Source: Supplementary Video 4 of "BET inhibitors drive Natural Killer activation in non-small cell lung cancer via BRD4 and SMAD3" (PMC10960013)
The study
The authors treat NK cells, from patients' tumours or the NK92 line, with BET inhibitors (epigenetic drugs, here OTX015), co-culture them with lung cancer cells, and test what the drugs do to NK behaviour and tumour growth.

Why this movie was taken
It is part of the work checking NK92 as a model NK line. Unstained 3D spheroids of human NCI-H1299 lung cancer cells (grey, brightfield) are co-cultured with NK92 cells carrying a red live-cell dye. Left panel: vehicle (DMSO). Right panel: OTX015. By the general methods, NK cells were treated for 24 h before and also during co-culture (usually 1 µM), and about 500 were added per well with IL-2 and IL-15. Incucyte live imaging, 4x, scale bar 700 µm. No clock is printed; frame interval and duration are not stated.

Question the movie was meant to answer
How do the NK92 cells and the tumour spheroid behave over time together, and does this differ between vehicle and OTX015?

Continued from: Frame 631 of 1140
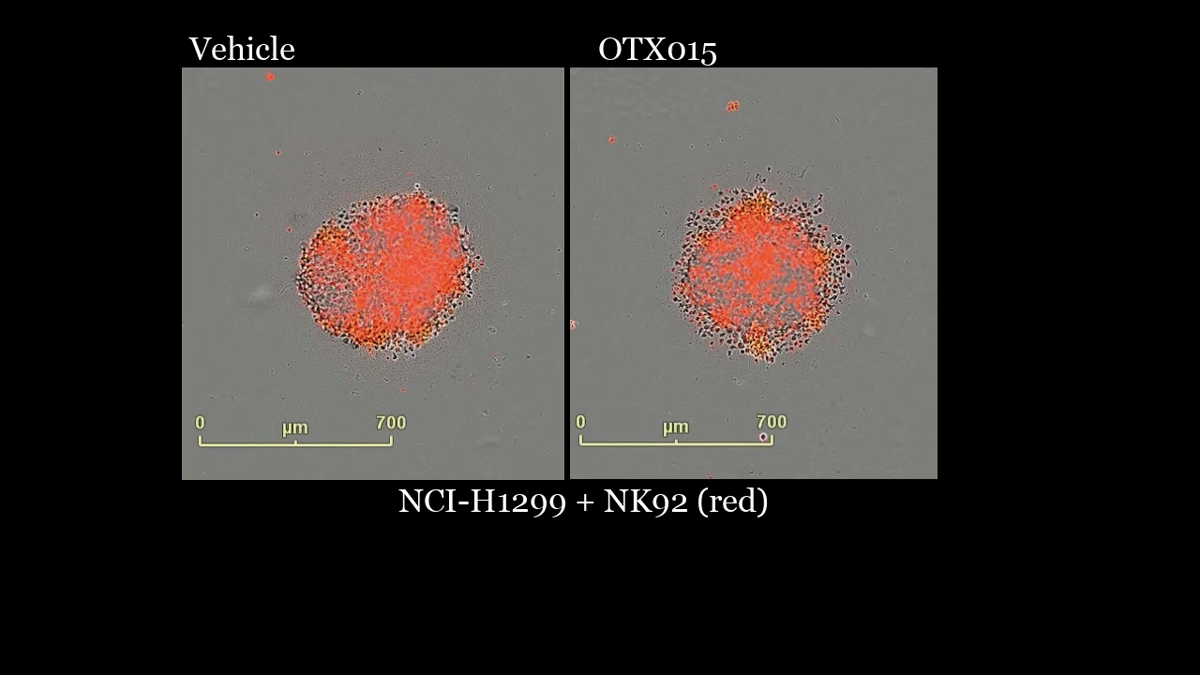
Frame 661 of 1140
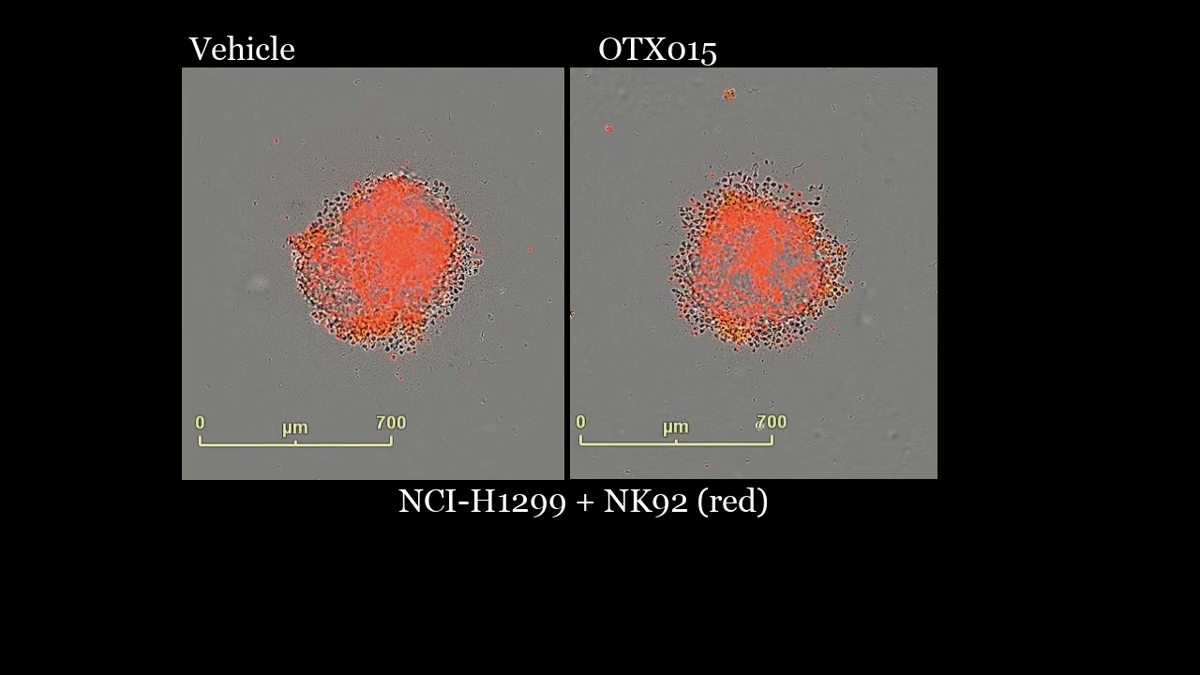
The vehicle co-culture is now loosening at its margin too, so the contrast in edge cohesion I stressed last time is narrowing. Separate, rounded, mostly weakly labelled cells have spread outward along both flanks and the lower pole, enlarging the outline by about 10% and leaving the dense NK label as a more distinct inner body. Either tumour cells are losing cohesion or dye-poor NK92 daughters are accumulating there. Because vehicle cells do this as well, OTX015 is not required for the fringe, though it may hasten or widen it.

The vehicle aggregate also turns counterclockwise by about 12–16°. The NK cluster on the formerly bare lobe and the sparsely labelled region beside it move together in that sense, so whole-body rotation carries them, while the cluster's sharpening into a pointed bulge is local.

In the treated well, the fringe persists around a slightly rounder labelled body, which keeps turning counterclockwise by roughly 10–20° along with its upper and flank clumps. The lower clump does not follow and flattens toward the same side as the upper one, so NK redistribution, shear or tilt must act there. Both cores remain intact, with killing unproven.

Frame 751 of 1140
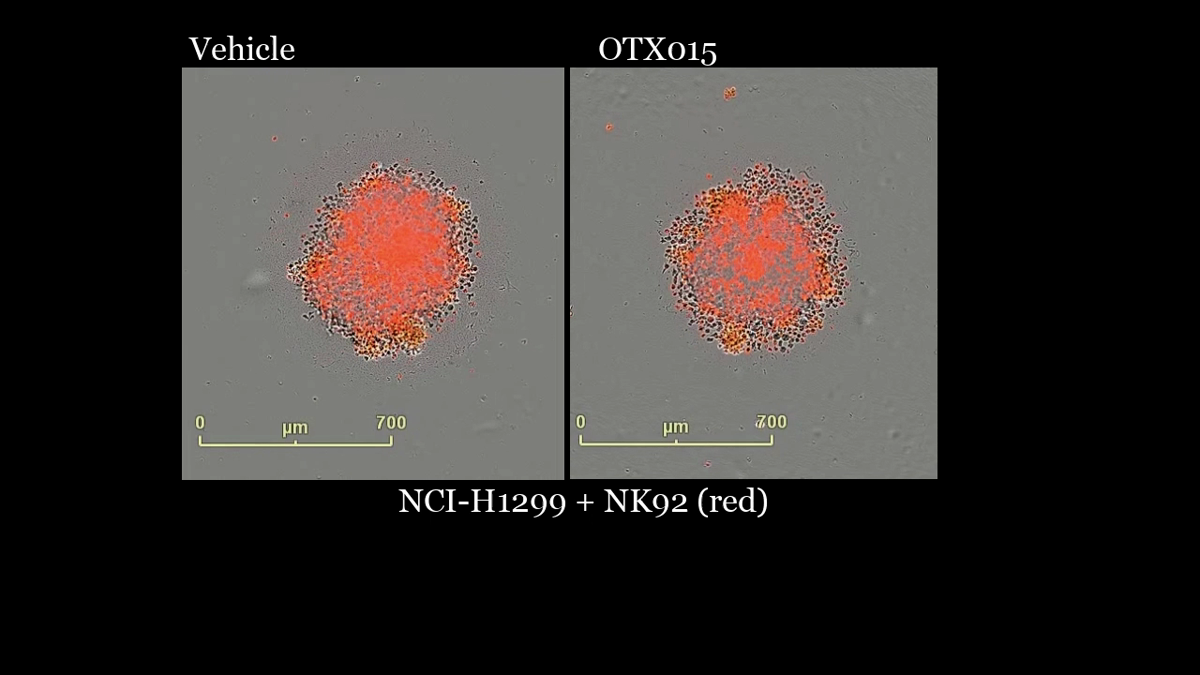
The vehicle NK92 cells are now distributed across both tumour lobes, and some at the lower edge have gathered from a flat band into a protruding clump. The formerly bare lobe carries nearly continuous, finely mottled label, further evidence that NK access was delayed rather than refused, although tilt could contribute. A cleft opens above its shoulder bulge early in the interval, then fills with loose cells. The whole body turns slightly, by about 8–10°, in the first step, which accounts for part of the bulge's shift down the flank. The lobes therefore remain joined.

The OTX015-treated co-culture keeps its persistent fringe, now thickest above and at the lower flank. NK label is bunching into separate clumps on the upper shoulder, one flank and the lower pole, indenting the inner body's outline. With little rotation here, this is mostly local NK–NK adhesion and crawling. Core label looks more broken, consistent with NK redistribution, dye dilution or NK loss.

Fine particles around the vehicle spheroid become more conspicuous, while its rim cells are no sharper than before and the treated well lacks such a halo. Focus is thus an unlikely full explanation; cell fragments are possible. Both aggregates gain about 9% in outline, so greater killing in either well remains unproven.

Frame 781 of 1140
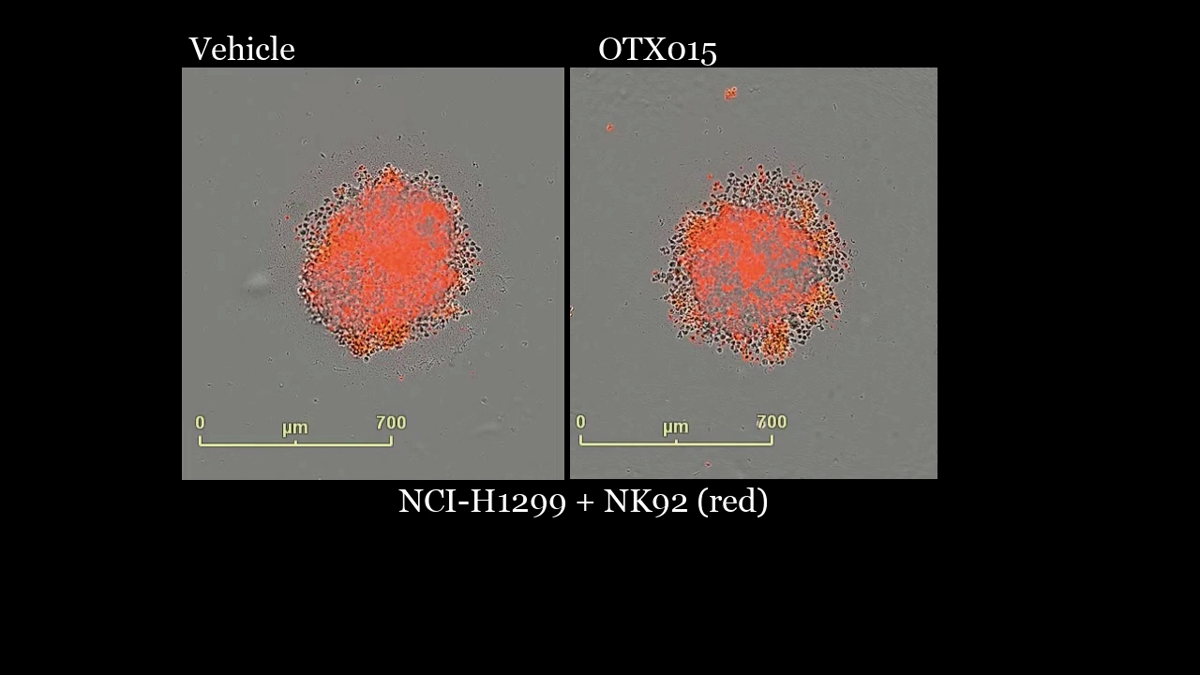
Both co-cultures mainly rotate as cohesive bodies here, rather than their NK92 cells crawling to new sites. In the OTX015 well, the NK clumps at the lower pole, flanks and upper shoulder all shift around the tumour counterclockwise, by roughly 35–40°, and largely keep their spacing. This is the largest single turn so far. The vehicle's clumps and flank bulge turn less, by about 8° in the opposite sense, while its lower clump flattens into the rim. Detached NK cells beyond the treated tumour stay put, so the whole field has not turned. Uneven traction by edge cells on the well floor could drive this, as could fluid disturbance; opposite senses in the two wells argue against one shared disturbance of the plate.

The turn appears as one jump between acquisitions, so its speed is unresolved.

The treated core label remains more broken and both loose fringes persist. Turning intact shows both bodies are still mechanically joined, with no clear tumour loss.

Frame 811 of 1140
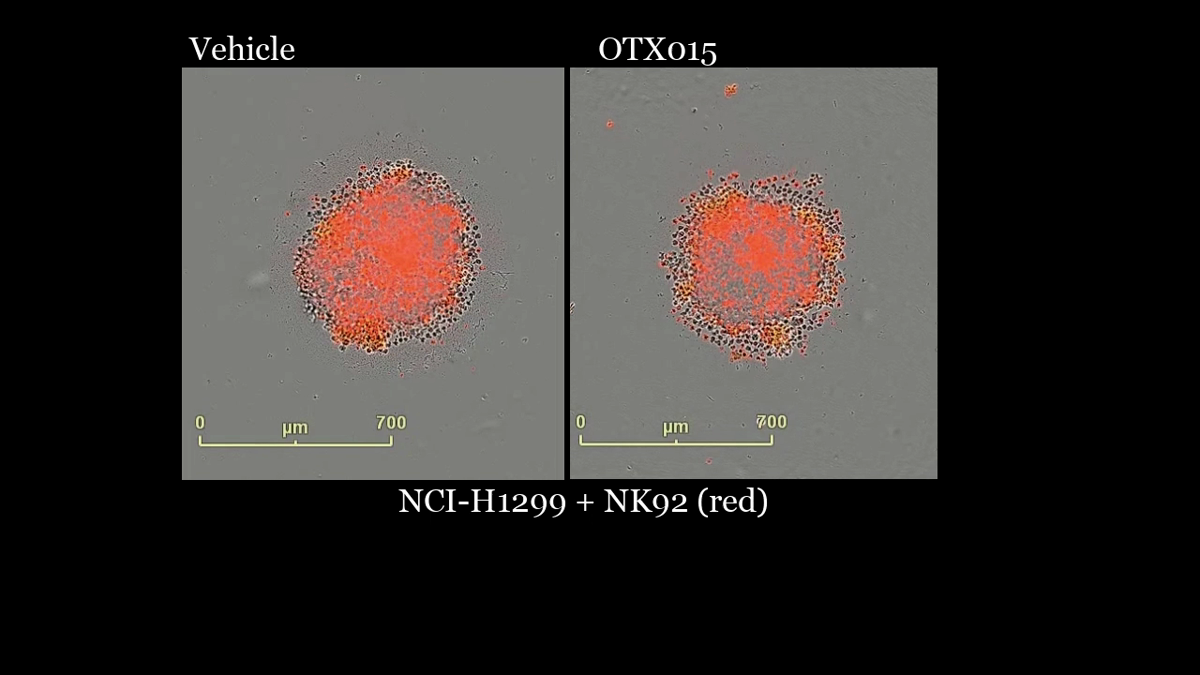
The NK92 cells redistribute locally in the treated aggregate, while the vehicle aggregate keeps turning as a joined body. In the OTX015 well, the lower-pole and two upper-flank NK clumps nearly hold their positions, with at most a small turn back, while the clump on the lower flank spreads into the inner body and another gathers on the opposite flank. Label now fills part of the previously bare side of the core, leaving the main gap lower down. Local crawling and regrouping fit this best, though a slight tilt could expose different faces.

The treated fringe draws in very slightly, by about 3% of the outline, so its width still fluctuates through re-adhesion, cell loss or rearrangement. Several labelled cells sit at its outermost edge, showing that at least part of the fringe is NK92.

The vehicle turns clockwise by a further 12–18°: its lower NK band, flank NK patch and a gap in the core label all move in that sense. The lower band also contracts into a compact clump and the pointed flank bulge is absorbed, which are local changes. The outline grows by nearly 10% as loose cells thicken the rim. Both bodies persist, without proven killing.

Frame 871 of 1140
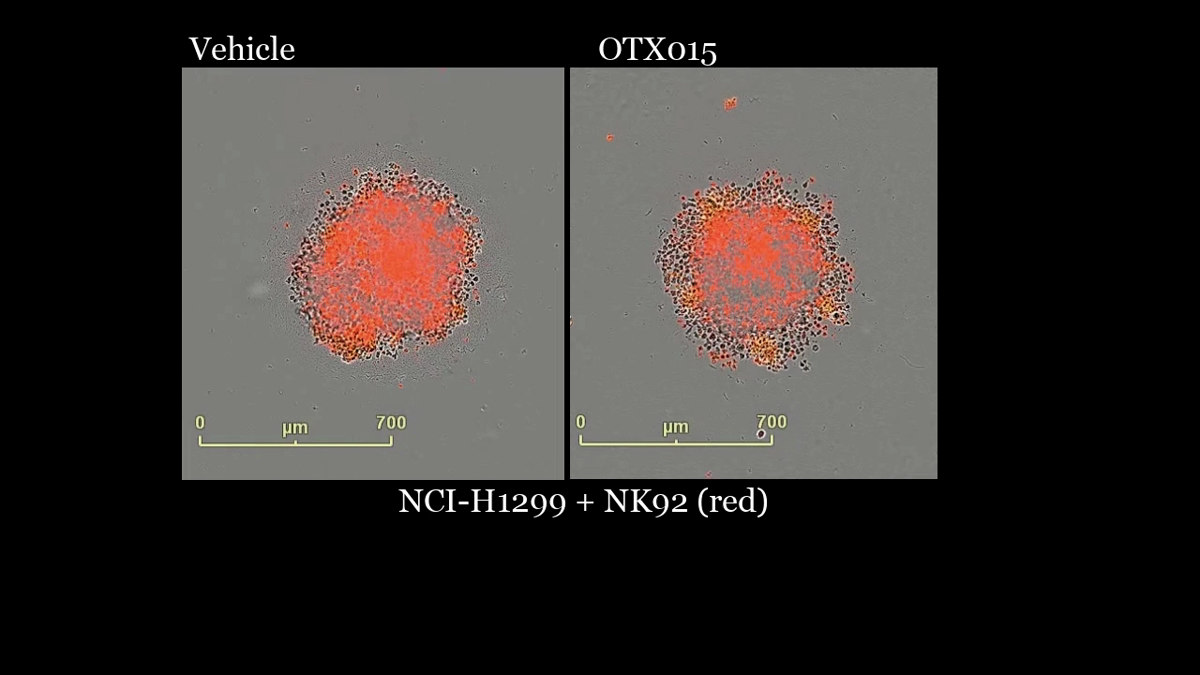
The OTX015-treated co-culture is sorting into a compact, dye-rich inner body and a broader margin of loose, mostly weakly labelled round cells. The fringe widens by mid-interval and then fills further on one flank, so the modest drawing-in I noted last time was temporary. NK92 clumps persist at the upper shoulders and lower pole, and one becomes prominent on the lower flank. They grade into the fringe through similarly rounded cells, which favours some dye-diluted NK92 daughters there, although detached tumour cells remain possible. The inner body keeps its size while the whole outline gains about 8%, so the widening is new margin rather than material taken from the core. Field drift accounts for much of its apparent displacement.

In the vehicle well, a tuft of loose cells protrudes from one flank and is then reabsorbed. Labelled tissue replaces the loose cells on the lower flank, exposing a shallow notch beside the persistent lower NK clump; local crawling, contractility or tilt could do this. Its outline is nearly unchanged here. Its core label stays broader and its fringe narrower, without showing less killing.

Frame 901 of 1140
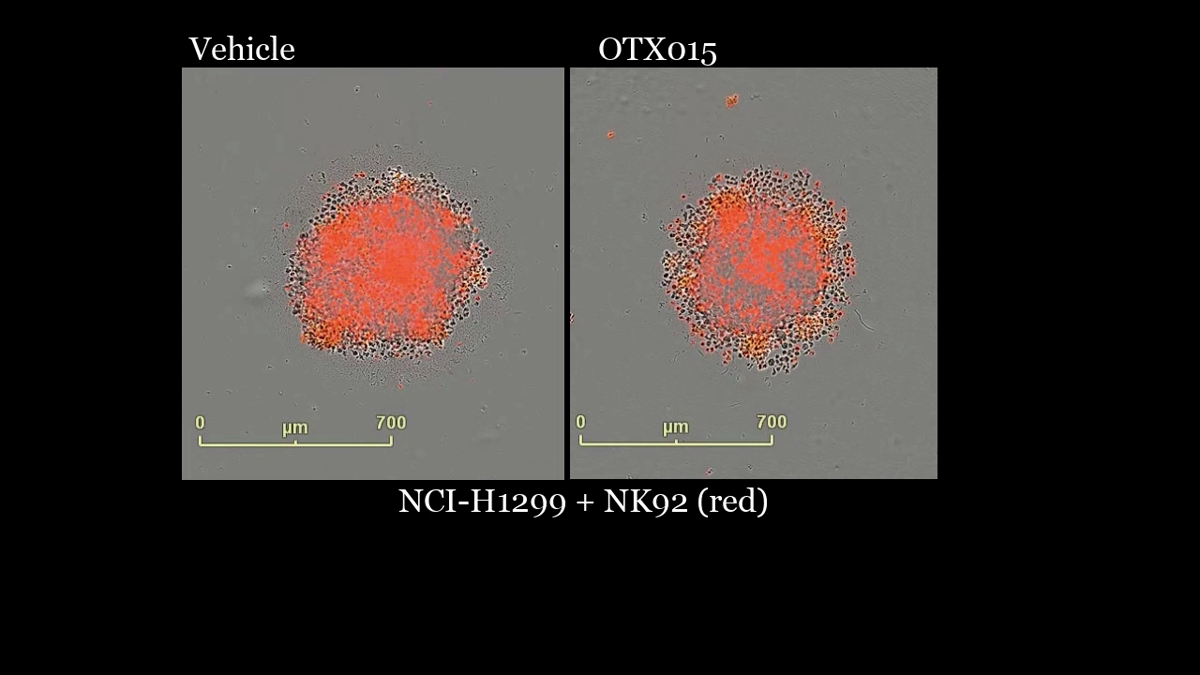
Both aggregates turn clockwise as joined bodies while their NK92 cells and loose margins rearrange. In the OTX015 well, the flank and lower-pole NK clumps all shift around the body by about 10–15°, in unequal amounts, while the detached NK cells beyond it barely move. Partial rotation with local crawling or shear fits this better than independent migration alone. The upper clump becomes denser and joins the labelled inner body, while the fringe on the opposite flank breaks into small clusters with gaps. The fringe is probably a weakly adherent layer that regroups rather than a steadily advancing zone of damage.

The vehicle turns about 15° the same way: its lower NK clump, its lower-flank clump and a gap in the core label all move together, so rotation explains most of their shift. Labelled tissue and loose cells also fill the lower notch, making it another temporary indentation. The vehicle's loose margin thickens along the top and lower edge and its outline grows by about 6%, narrowing the contrast in edge cohesion, but its core label stays more continuous. The turn occurs in one step, so its speed and cause are unresolved, and killing remains unproven.

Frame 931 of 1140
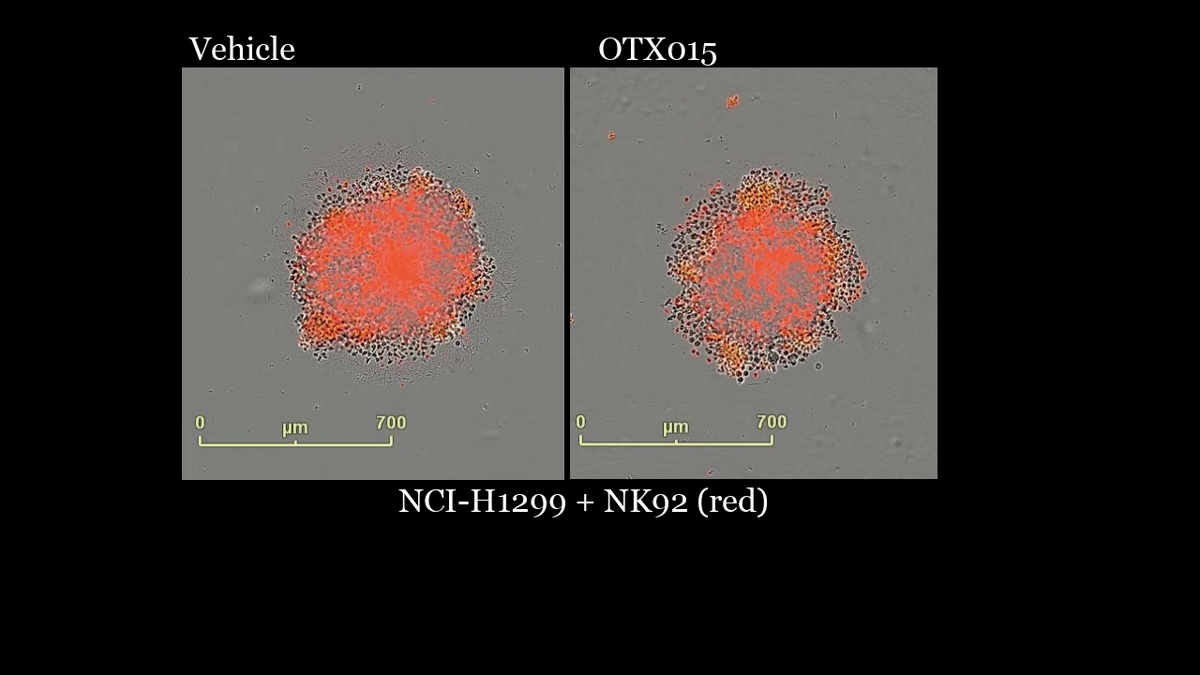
The OTX015-treated aggregate turns again as a joined body while its margin reorganises. Its NK92 clumps at the upper shoulder, flanks and lower pole all shift in the same sense, mostly by about 15–20°, while detached NK cells outside barely move. Because the change occurs in one acquisition step, its speed is unknown; uneven traction by edge cells or fluid disturbance could drive it. The upper clump also bulges outward, away from the labelled inner body, so its joining last time was temporary. This suggests local NK–NK adhesion or crawling, or a tilt. The fringe thickens along one flank and remains indented elsewhere, as expected of a weakly adherent layer.

In the vehicle well, upper-margin NK cells shift along the edge, while the lower corner clump stays nearly fixed and the body turns by only a few degrees, so rotation alone cannot explain the change. Label fills the bare patch near one flank, while tumour texture shows more elsewhere and loose cells extend below. Vehicle core label remains more continuous. Both outlines grow, by about 6% in vehicle and 3% with OTX015, so any killing is not exceeding growth or spreading.

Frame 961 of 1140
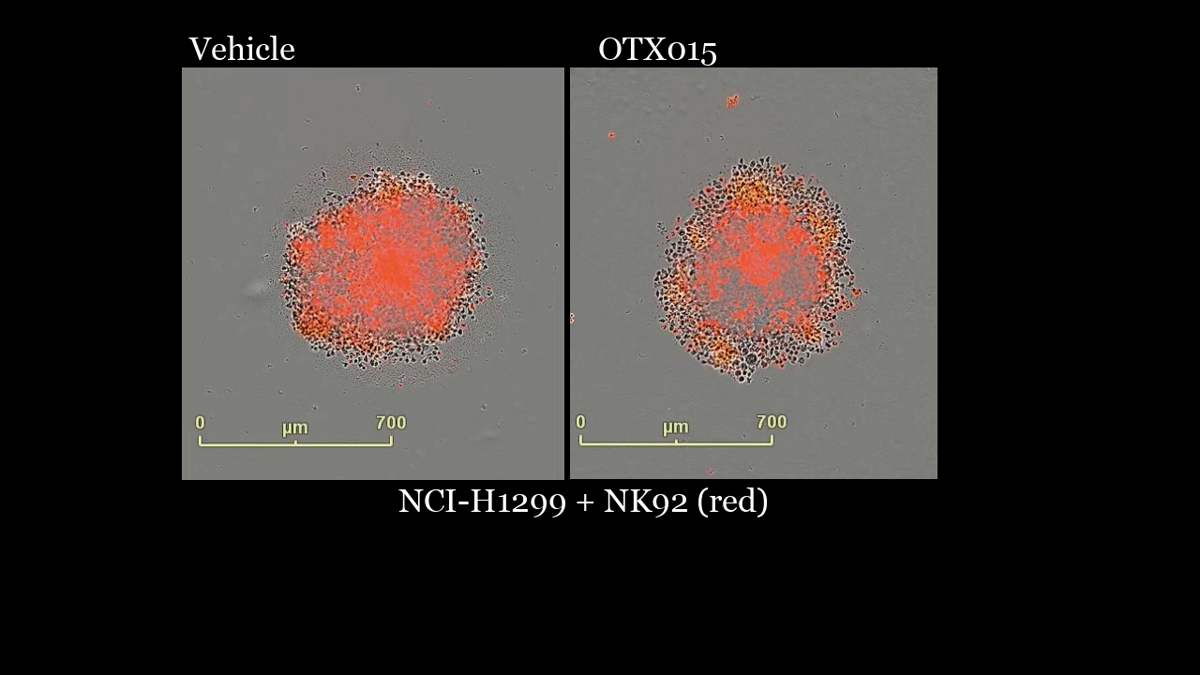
The NK92 cells and loose margins are rearranging unevenly, rather than turning with the tumours as a whole. In the OTX015 well, NK clumps at the upper shoulder and lower pole shift slightly to one side, the clump on the opposite lower flank moves the other way, and a swollen round cell near the pole moves farther than its neighbours. Detached NK cells outside stay put, so local crawling, shear or tilt fits best. Fringe cells extend upward and fill the flank notches while thinning on the opposite flank, elongating the aggregate and adding about 6% to its outline. NK label concentrates centrally, leaving a broader poorly labelled lower core; NK redistribution, dye loss or tilt could explain this without tumour death.

In the vehicle well, the upper NK cluster shifts along the margin and the lower corner clump flattens into the rim, while loose cells thin along one upper flank, leaving a straighter edge. Re-adhesion or cell loss is possible, and the outline barely changes. Both bodies remain joined, so killing is still unproven.

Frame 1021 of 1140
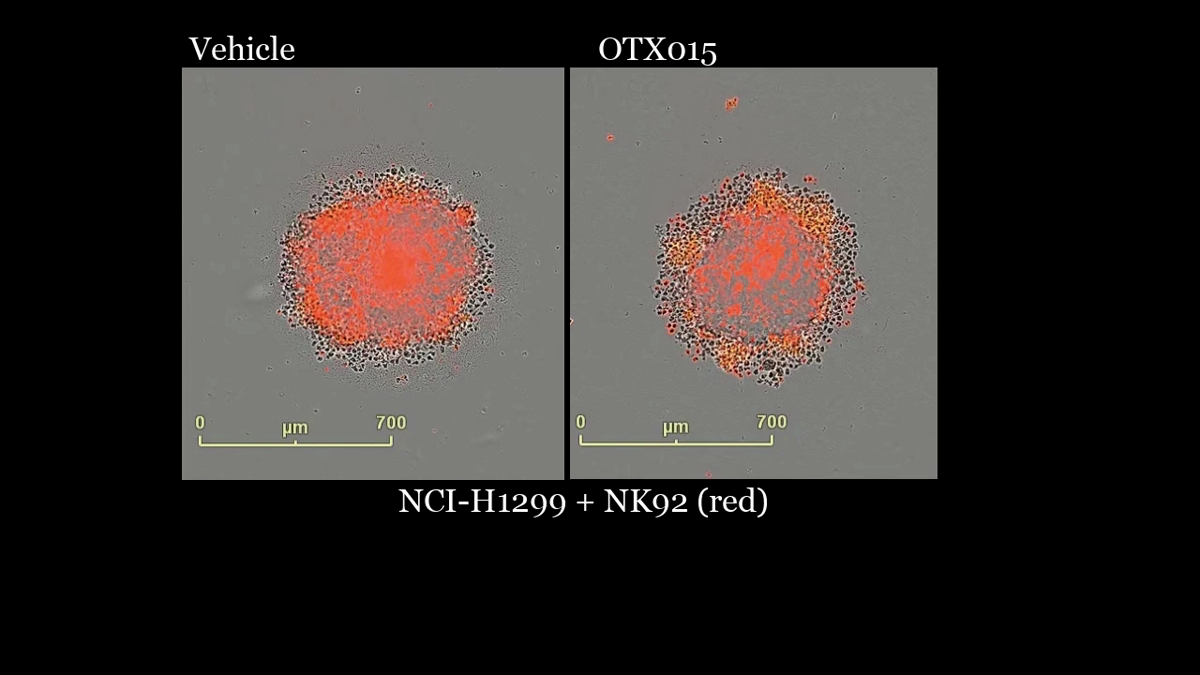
The OTX015-treated NK92 cells regroup along the rim while the tumour body stays whole. The flank clumps first tighten into outward bulges. Then most upper and lower clumps, with the swollen round cell, shift clockwise, while label between the top and upper-flank clumps joins into one band and the two clumps on the opposite flank are replaced by one broad patch. Partial rotation plus NK–NK merging fits this, although the merging could also be spreading and tilt. The central concentration of NK label I noted last time loosens into an even mosaic, so it was not a lasting poorly labelled zone. The fringe becomes more even around a sharply bounded inner body.

In the vehicle well, a peak at the top and a lower-flank bulge form and are then reabsorbed, as an NK clump appears on the upper shoulder. Loose cells now ring more of this tumour, again narrowing the contrast in edge cohesion. Vehicle core label remains broader and more continuous, and its labelled body is still enlarging, whereas the treated one is not. Both outlines grow, slightly in the treated well and by about 6% in vehicle, so killing is unproven.

